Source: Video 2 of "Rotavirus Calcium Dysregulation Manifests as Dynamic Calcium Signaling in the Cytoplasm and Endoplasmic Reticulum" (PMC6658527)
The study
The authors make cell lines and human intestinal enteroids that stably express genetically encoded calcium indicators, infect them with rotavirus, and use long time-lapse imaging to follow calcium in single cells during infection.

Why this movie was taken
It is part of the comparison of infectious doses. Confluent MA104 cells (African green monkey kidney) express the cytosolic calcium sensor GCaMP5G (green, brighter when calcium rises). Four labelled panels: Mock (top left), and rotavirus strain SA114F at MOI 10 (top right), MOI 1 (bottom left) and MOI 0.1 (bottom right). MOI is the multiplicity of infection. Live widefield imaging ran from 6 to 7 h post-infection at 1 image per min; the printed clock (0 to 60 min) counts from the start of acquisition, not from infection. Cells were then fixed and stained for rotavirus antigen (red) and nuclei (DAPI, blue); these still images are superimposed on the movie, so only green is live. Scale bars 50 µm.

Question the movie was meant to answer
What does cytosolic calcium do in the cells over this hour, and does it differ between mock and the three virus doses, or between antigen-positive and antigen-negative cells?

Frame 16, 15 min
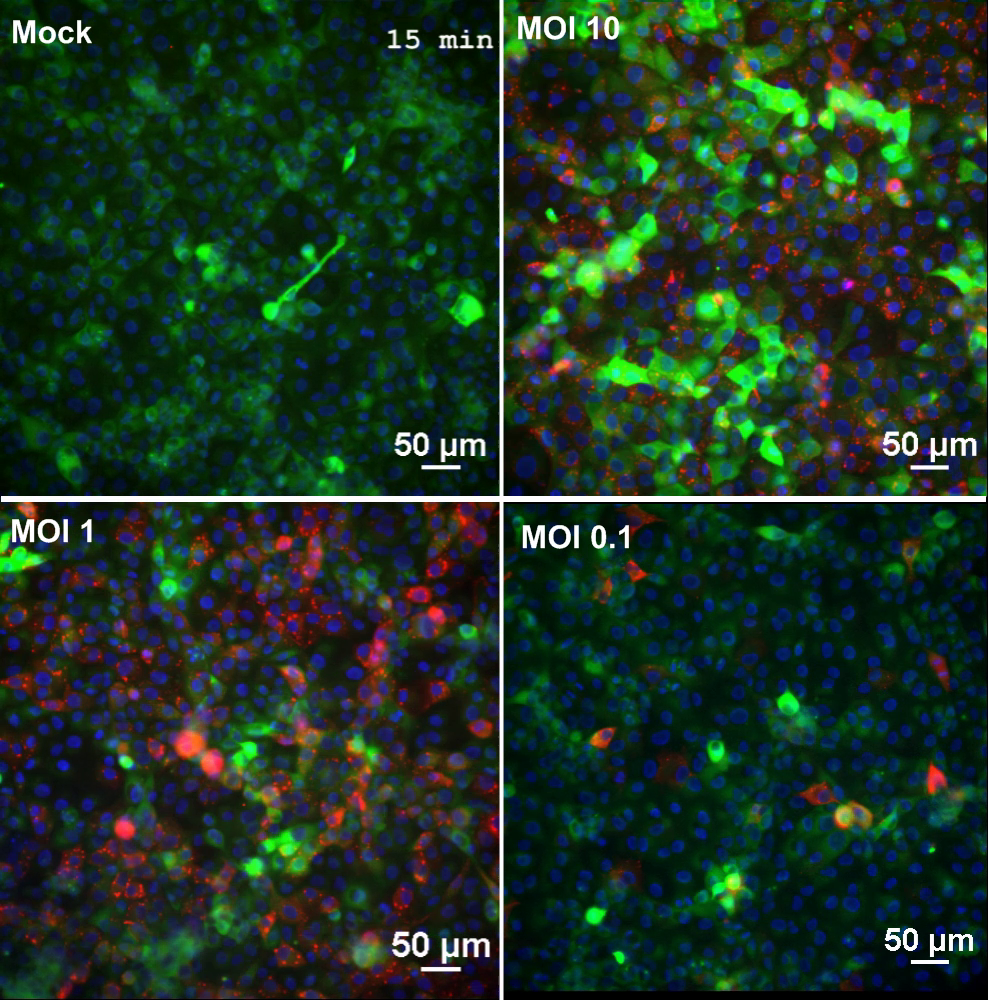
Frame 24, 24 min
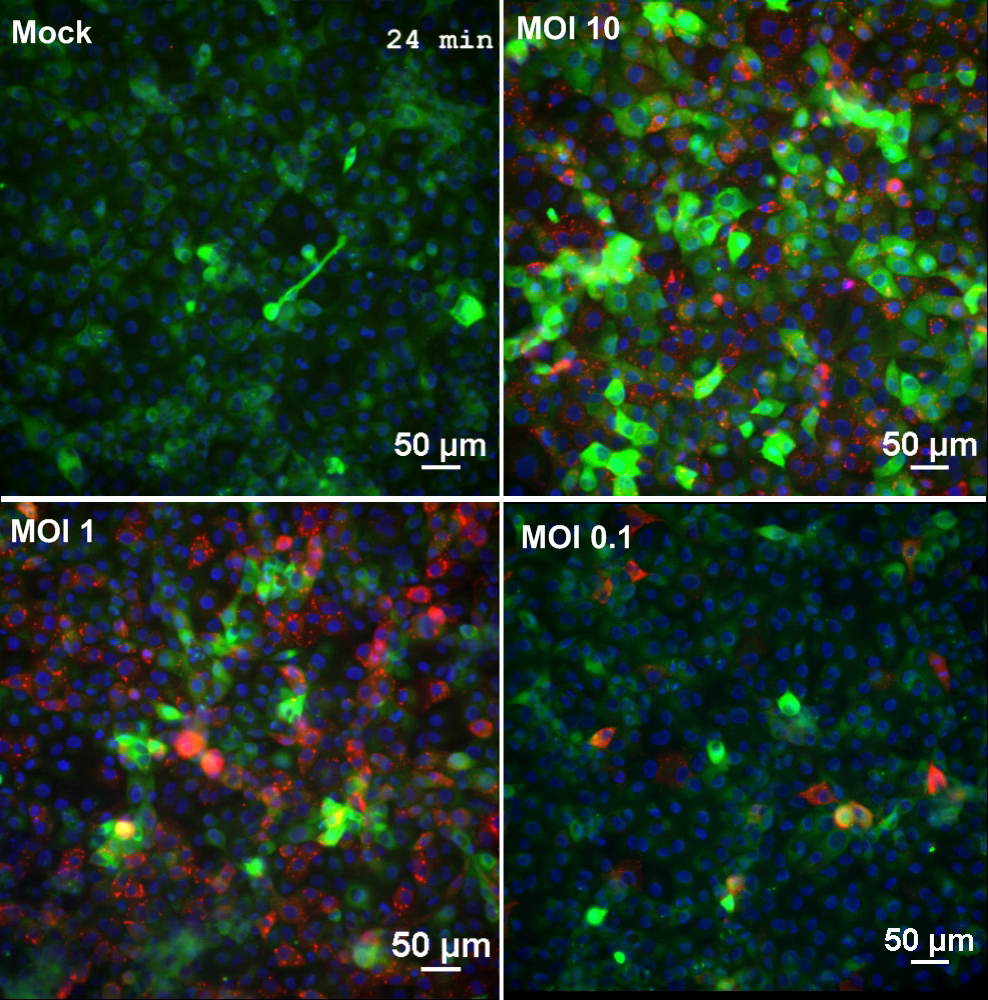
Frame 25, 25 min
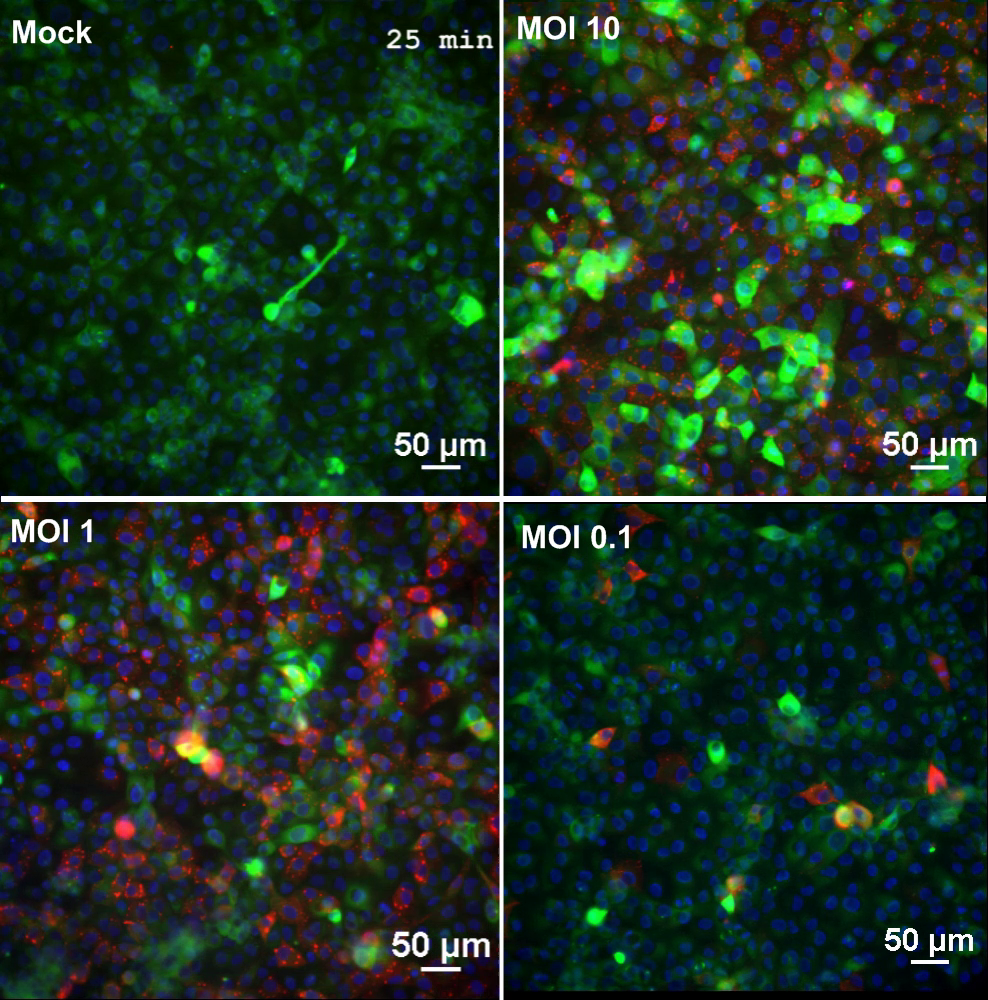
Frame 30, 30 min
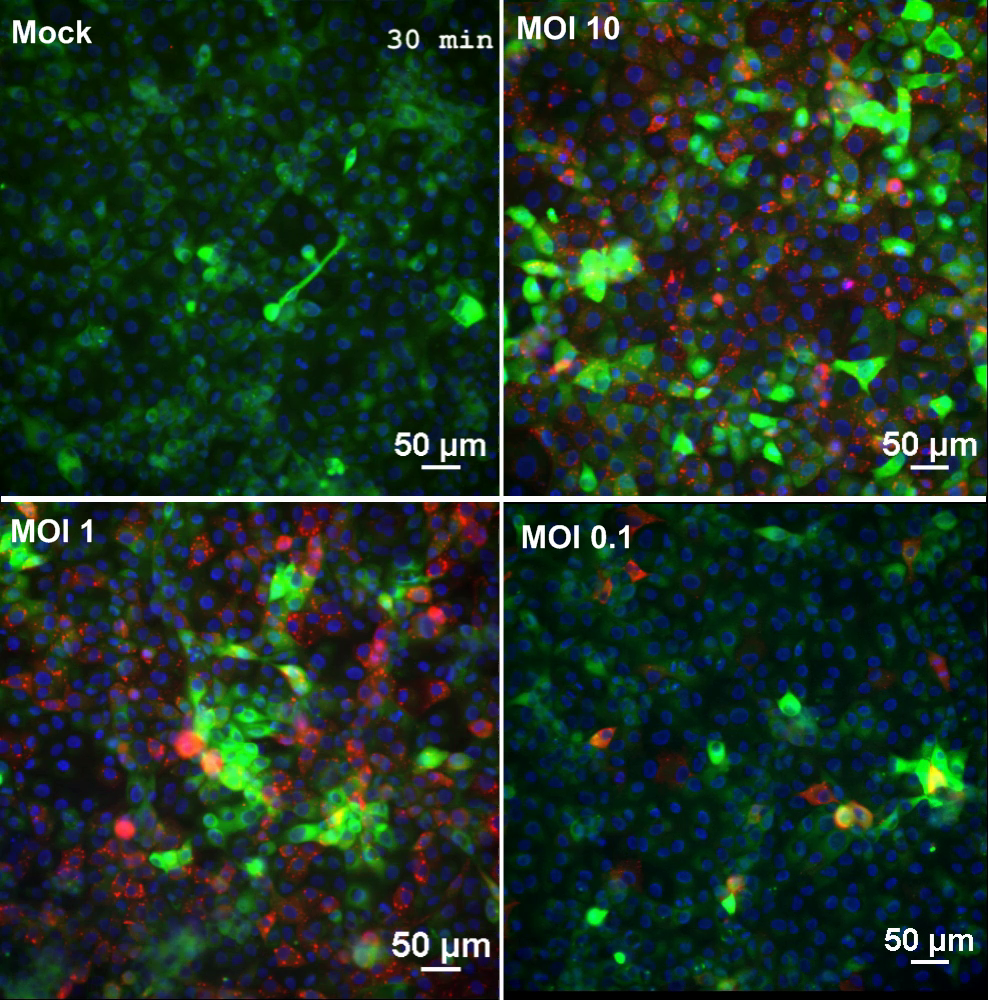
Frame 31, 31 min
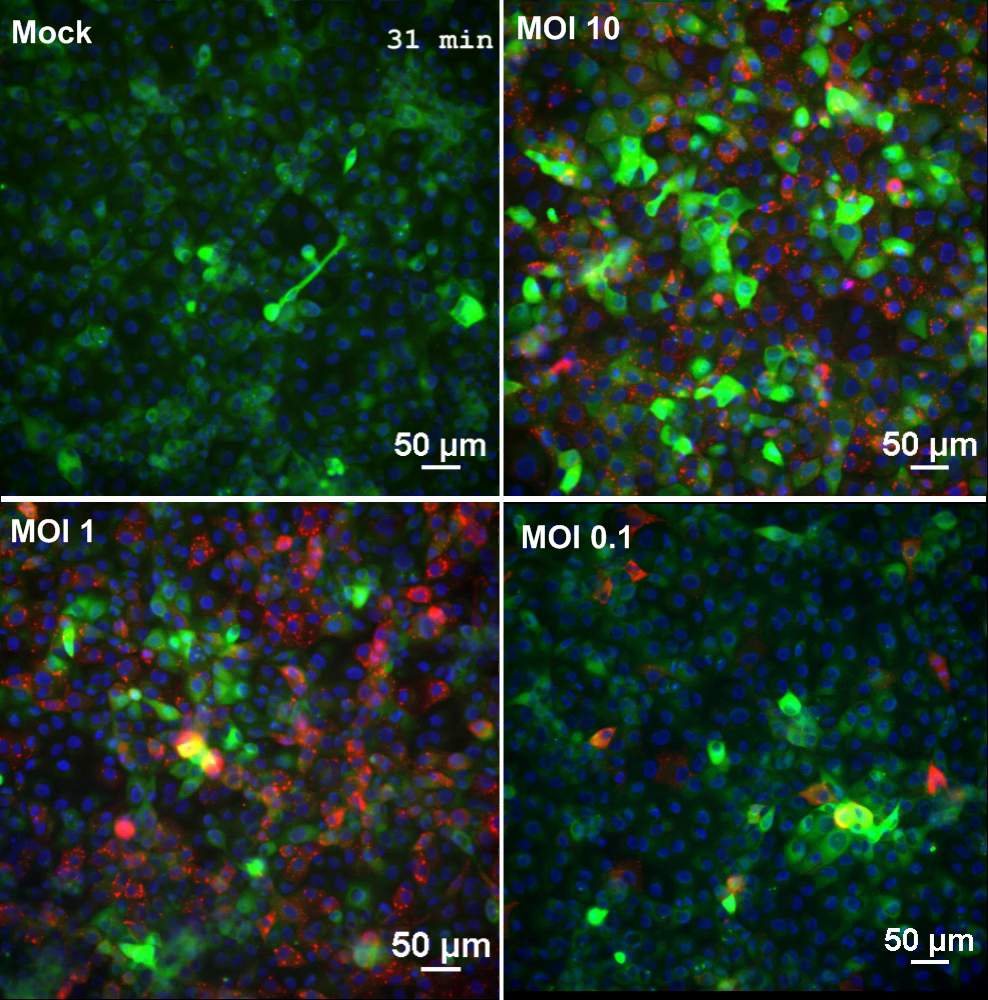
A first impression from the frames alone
A bystander-like neighbour stays high for about 45 min after one recruitment event. The frames show this cell rising at 15 min with the local response and staying high to 60 min, while the other responders clear within a minute or two and the infected cell itself falls to baseline by 22. Passive response to a brief messenger pulse predicts quick clearance, so the cell has lost calcium control. Possible causes are direct contact with a leaking cell, uptake of secreted viral product, early infection below antigen detection, or death. All of these are inference.

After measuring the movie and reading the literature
The "stuck-on neighbour" is probably an infected cell
One cell beside a virus-positive cell does stay calcium-high for the last 45 minutes, but it carries faint viral stain and was flickering before the event, so it is more likely an infected cell than an uninfected neighbour that lost control.

What cannot be settled comes first: there is no viability dye, viral RNA or unclipped signal, so infection is probable, not proven, and cause is untested.

The event is real. One angular cell touching a strongly antigen-positive cell at MOI 0.1 goes from 98 to 250 grey levels between frames 15 and 17 and stays at the display ceiling to frame 60. It is 1 of 472 segmented cells to do so. Other wave responders were brief: of 66 low-red cells, 8 were still raised one frame later and none after two, with two raised again at frame 21. Of eight cells around the positive one, seven were back at baseline by frame 21.

'Bystander' is the weak part. The cell had already risen at frames 5, 7 and 10, before the neighbour's large rise at 13. It also carries stain. Red along the line from the positive cell stops falling and holds at 36-39 across this cell, then drops to 5 beyond it. Bright green objects elsewhere have red of 12-13, and the cell's red is unchanged when its green is low. Two or more early abrupt rises occurred in 3 of 30 cells with red of 30 or more, including this one, and in 0 of 442 others.

Spiking and then holding is seen under infection: 11 of 398 cells at MOI 10, 0 of 550 mock, and 11 objects in Video 1 against 0 mock. In Video 4's low-dose panel 7 of 7 were reporter-positive, with one unresolved mock object. Above all, Supplementary Fig 1A plots 2 of 10 infected cells that spike and then step up at about 7 hpi, although its record ends within minutes.

Some measurements go the other way. No MOI 1 cell of 516 latched. At MOI 10, 8 of 11 latching cells had below-median antigen (p = 0.075), and most red cells at MOI 0.1 (24 of 30) showed no early rise. So infection does not usually produce a latch in this hour, and strong antigen does not predict one. Low antigen and latching might go together, but that is only a trend.

Later papers explain the brief neighbour responses by ADP waves; none of the passages I read reports a latched neighbour. What is left is one cell whose hold starts with the largest wave. Waves are frequent enough for chance. Its shrinking outline fits contraction or dimming, so whether it is dying stays open.

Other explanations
1. Uninfected neighbour driven high by contact with a leaking cell or secreted viral product: about 0.1. For: touches a positive cell, rises with the wave, red is weak, and latching MOI 10 cells tend to low red. Against: prior rises and own red plateau; 7 of 8 surrounding cells cleared; only 1 of 25 cells near strongly red cells latched, this one.
2. Dying uninfected cell with red from debris or an overlying fragment: about 0.07. For: red patch near its left tip, shrinking outline, green specks below. Against: red fills the body and a compact single nucleus is present after fixation. Death of an INFECTED cell is not excluded and fits the main explanation.
3. Display artefact: under 0.03 for the step, since surrounding cells change independently; the flat top itself is clipping.

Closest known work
Nearest: PMC6658527, the source (opened): Supplementary Fig 1A plots the same spike-then-step-and-hold in infected cells. Left over: a longer hold (about 45 min), at MOI 0.1, starting with a local wave, in one weakly stained cell.
PMC10790754 (opened): infected cells have IP3R-independent signals; uninfected neighbours have wave signals through ADP/P2Y1/IP3R. Fits the other responders; no latched neighbour in the passages read.
PMC11740935 (opened): NSP4 conductance triggers waves; no sustained neighbour in the passages read.
PMC7891116 (opened, commentary on the 2020 Science paper, which was not opened): antigen-negative neighbours respond through ADP; no latch in the passages read.
PMC11854656 (opened): infected cells lyse near 12 h and adjacent cells become infected later; too late to explain this event at 6-7 h.

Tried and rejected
A mock 'latch' at (x397, y46) is probably the clock gaining a digit at frame 11; it is absent once the text area is excluded. A run-length count also caught mock and MOI 0.1 cells that were bright throughout, so the step measure was used; it finds the target and MOI 10 cases. Bleed-through and simple blur were tested and do not explain the red. Latching tied to strong antigen was tested at MOI 10 and not found; the trend is the other way (p = 0.075). MOI 10 red cannot label single cells negative: its 10th percentile is 23, but mock median is 11 and a few mock cells read over 100. Video 4 low-dose panel: 7 of 7 red against 15-34% of pixels red, but its display saturates. The frame 37 enlargement (395 px) includes a neighbour that flared by 115.

